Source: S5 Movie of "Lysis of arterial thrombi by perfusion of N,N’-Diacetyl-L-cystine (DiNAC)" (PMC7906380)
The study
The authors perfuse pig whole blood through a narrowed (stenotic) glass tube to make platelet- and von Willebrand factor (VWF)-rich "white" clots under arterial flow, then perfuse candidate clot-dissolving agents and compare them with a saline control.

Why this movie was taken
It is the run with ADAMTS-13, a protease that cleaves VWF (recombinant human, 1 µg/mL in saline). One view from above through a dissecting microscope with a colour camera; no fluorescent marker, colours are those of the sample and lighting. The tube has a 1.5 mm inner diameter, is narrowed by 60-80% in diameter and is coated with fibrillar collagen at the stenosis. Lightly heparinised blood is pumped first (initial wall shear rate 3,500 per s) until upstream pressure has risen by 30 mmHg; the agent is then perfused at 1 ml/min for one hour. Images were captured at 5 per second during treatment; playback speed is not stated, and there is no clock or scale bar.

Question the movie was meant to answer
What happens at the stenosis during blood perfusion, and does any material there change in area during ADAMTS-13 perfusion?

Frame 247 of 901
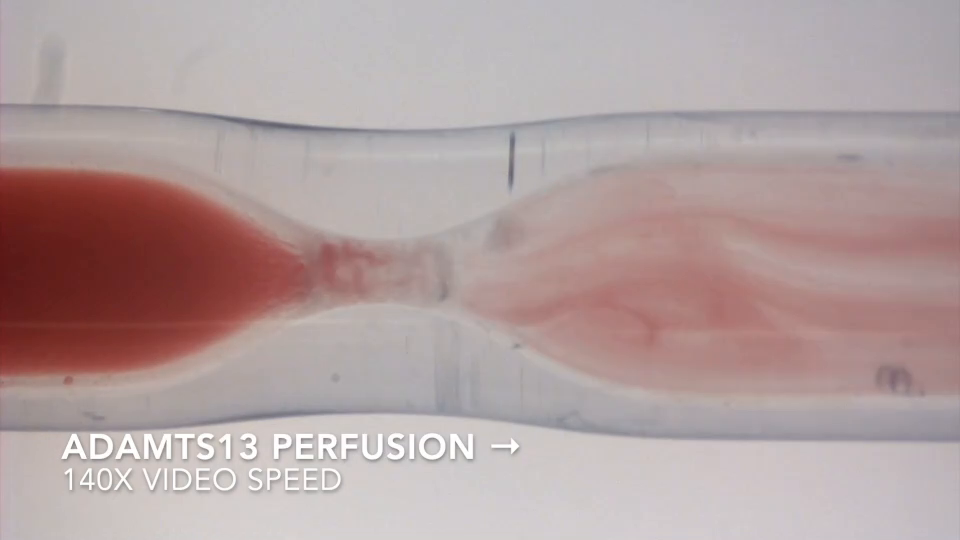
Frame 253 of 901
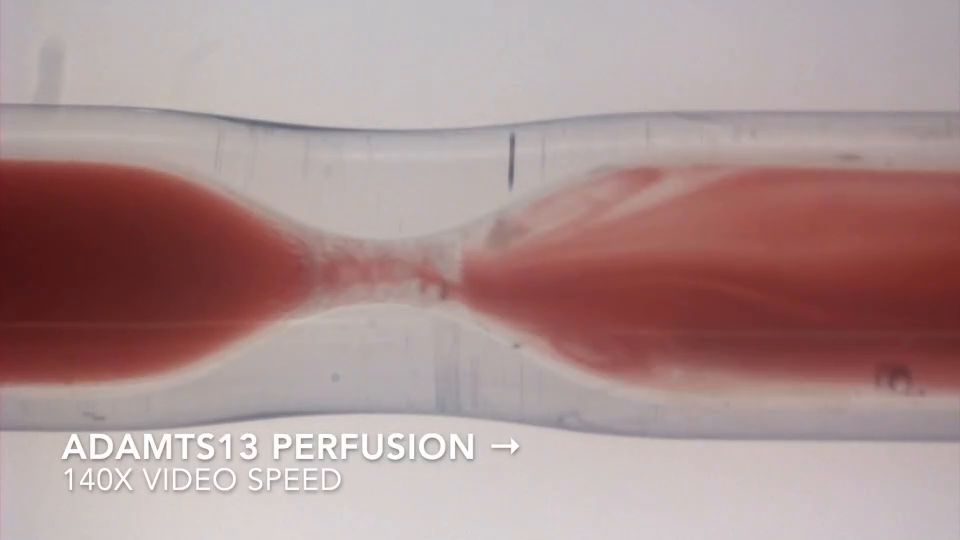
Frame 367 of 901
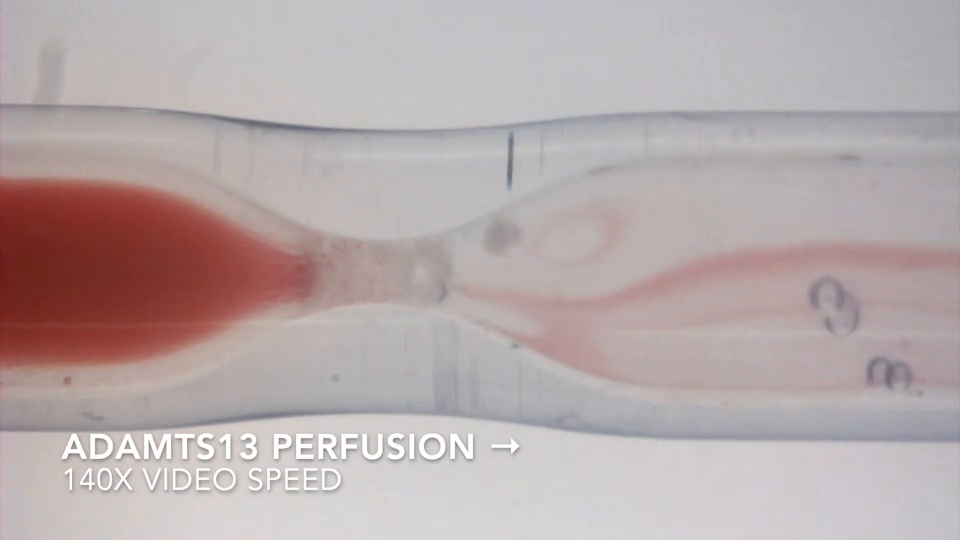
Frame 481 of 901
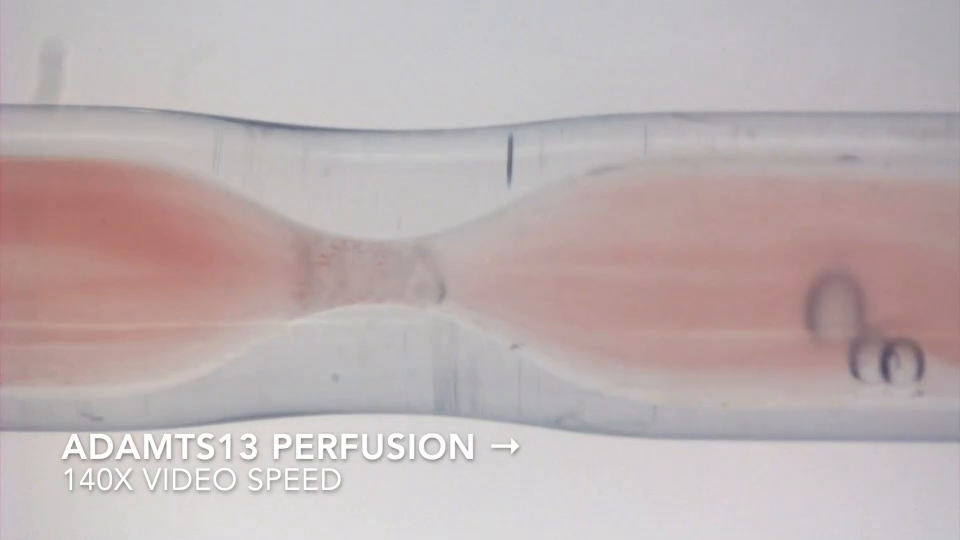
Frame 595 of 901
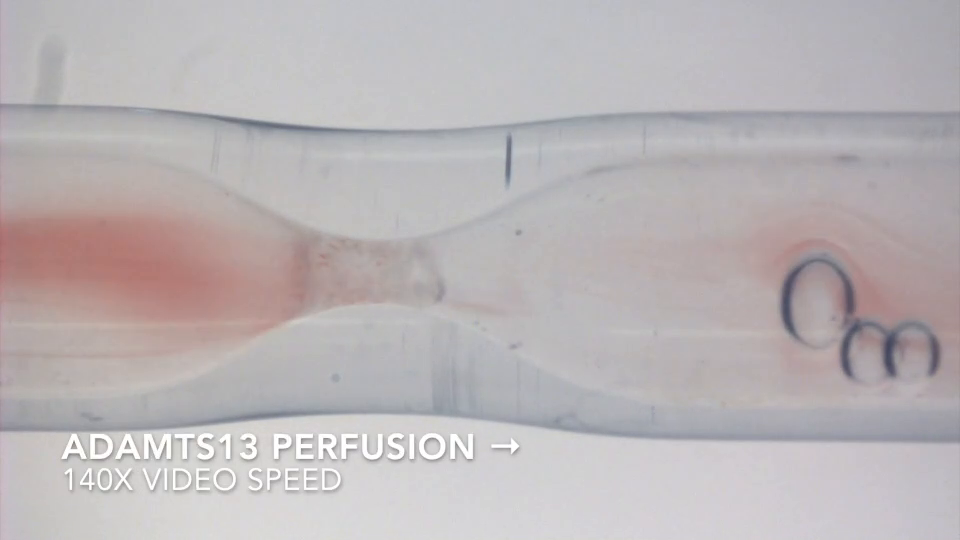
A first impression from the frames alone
Two projecting clot pieces leave within minutes while the main clot holds. Seen: a lobe on the downstream edge goes at about frames 399-411 (recorded in the notes), and the grey tuft is still compact at 412, stretched into the lumen at 438 and absent by the following views. The clot outline then stays nearly fixed to the end. This is the only clear loss of material in the run. Inference: parts projecting into flow may hang on stretched VWF that ADAMTS-13 can cut, while the packed body is shielded. Drag, changing flow or passing gas could also tear them off; the notes place bubbles near the tuft's loss but not before the lobe's. A single run cannot credit the enzyme.

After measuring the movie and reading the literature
Loose clot scraps leave during flow disturbances
In one ADAMTS-13 run two loose bits on the downstream side of the clot come off about 23 and 25 minutes into treatment, both (2 of 2) in moments when the flow was disturbed; the one saline run also lost its loose bits when a gas pocket passed, so the movie does not show that the enzyme released them, though it cannot rule out that it helped.

The cause of these losses is untested: no matched surge was given to saline or inactive-enzyme clots, and there is no pressure record or VWF label. What is seen is as follows.

In this single ADAMTS-13 run, three loose pieces leave the downstream side of the clot, not two. A lobe on the upper edge is drawn out at frames 401-405 and gone by 409; a grey scrap lies downstream at 411. A tuft beyond the throat lasts more than 250 frames, is displaced at 429, stretches at 433-437 and is gone at 439. Assuming 30 frames/s, that is about 23 and 25 min into treatment. A lower flap present at 175-197 is absent by about 225 but could not be timed. The clot edge then moves only 2-3 pixels.

Both timed losses (2 of 2) fall in a flow-disturbance window. The upstream blood signal has no jump above 0.08 in 65 samples before 403, then six in 34, at 407, 417, 429, 439, 455 and 461. The lobe goes with the first, the tuft is deformed with the third and lost with the fourth; bubbles stand upstream at 427 and 439. In the one saline movie, scraps persist to 871, a large gas pocket fills the throat at 873-877, and most are missing afterwards. Gas can therefore shed such material without enzyme.

Several measurements go against this reading. Four of six surges released neither piece. Both pieces survived heavy blood flow at 251-271 and pulses at 303-323. The surge measure was chosen afterwards and is less sensitive early. No bubble was seen crossing at 407, and the bubble at 439 was still upstream when the tuft had gone. The saline gas pocket was far larger. tPA and abciximab clots showed no discrete shedding in sampled frames (0 of 2).

Fig 4B looks like this run: its 5 min mask includes the tuft and lower flap and its 60 min mask does not. They are thus inside the reported area reduction, which did not differ from saline. The authors already propose that ADAMTS-13 needs tense VWF and may not penetrate the clot, and describe tethered breakage for DiNAC.

Flow disturbance tearing off weakly held scraps is the likeliest reading (about 65%, inferred). Prior weakening by the enzyme (about 20%) cannot be excluded. What is added to the paper is the timing in one run: ordinary shedding whose cause the movie cannot settle, and a reason to log bubbles in this assay.

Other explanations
1) ADAMTS-13 weakens VWF tethers under tension, then flow finishes the job (about 20%). For: pieces project into flow, are drawn out before loss, survived earlier flow changes and left only after about 22 min of exposure; established knowledge that ADAMTS-13 cuts stretched VWF; 0 of 2 other non-lytic treatments (tPA, abciximab) showed discrete shedding in sampled frames. Against: saline scraps also leave under gas; the paper finds no area effect versus PBS (p=0.52); calcium-poor perfusate. Not tested.
2) Steady drag and fatigue alone (about 13%). For: pieces deform over several frames before leaving, and most surges removed nothing. Against: both timed losses fall in surge windows.
3) Optical artefact or a bubble mistaken for clot (about 2%). Against: registered frames; tuft is grey, deformable, near the wall for more than 250 frames, unlike ringed bubbles, and does not return.
Side point: a blurred grey blob upstream at 439 and at the clot mouth at 441, gone at 443, could be the tuft pushed back by reversed flow or a new aggregate from the line; not resolved.

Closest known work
Nearest, opened: PMC7906380 (source). Same: this run in Fig 4B, with the pieces in the 5 min mask and not in the 60 min mask; tethered clot fragments breaking off in flow described for DiNAC with drag of 380-780 nN; the tension and shielding idea is in its Discussion. Left as new: only the timing of the losses and their coincidence with flow disturbances in one run. Not opened, openings read in search results only: PMC11106319, strength of shear-induced platelet clots; PMC7197795, ADAMTS13 variants cleaving VWF strings on endothelium under shear, no pre-formed clot; PMC6706451, shear unfolding of VWF needed for cleavage; PMC10670461, fluid and bubble flow detaching cancer cells, same kind of force, other cells. Four title-and-abstract searches only.

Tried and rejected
Segmenting the lower flap over time: blood contaminates its box before about frame 273, so its loss could not be timed or tested against disturbances. Thresholded clot area as a measure of slow lysis: scatter of 200-400 px and residual blood make the late drift uninterpretable. Counting bubbles parked downstream to date the lobe's loss: two overlapping bubbles are present from 383 to 441 (looking single when defocused, e.g. 405), so no arrival at 407 can be claimed; they are one at 443, after the tuft has gone. Duplicate frames: none found. Dimmed frames (e.g. 249, 691, 803) excluded. Earlier label 'artefact' and 80% were withdrawn: the losses are real and their cause is untested.

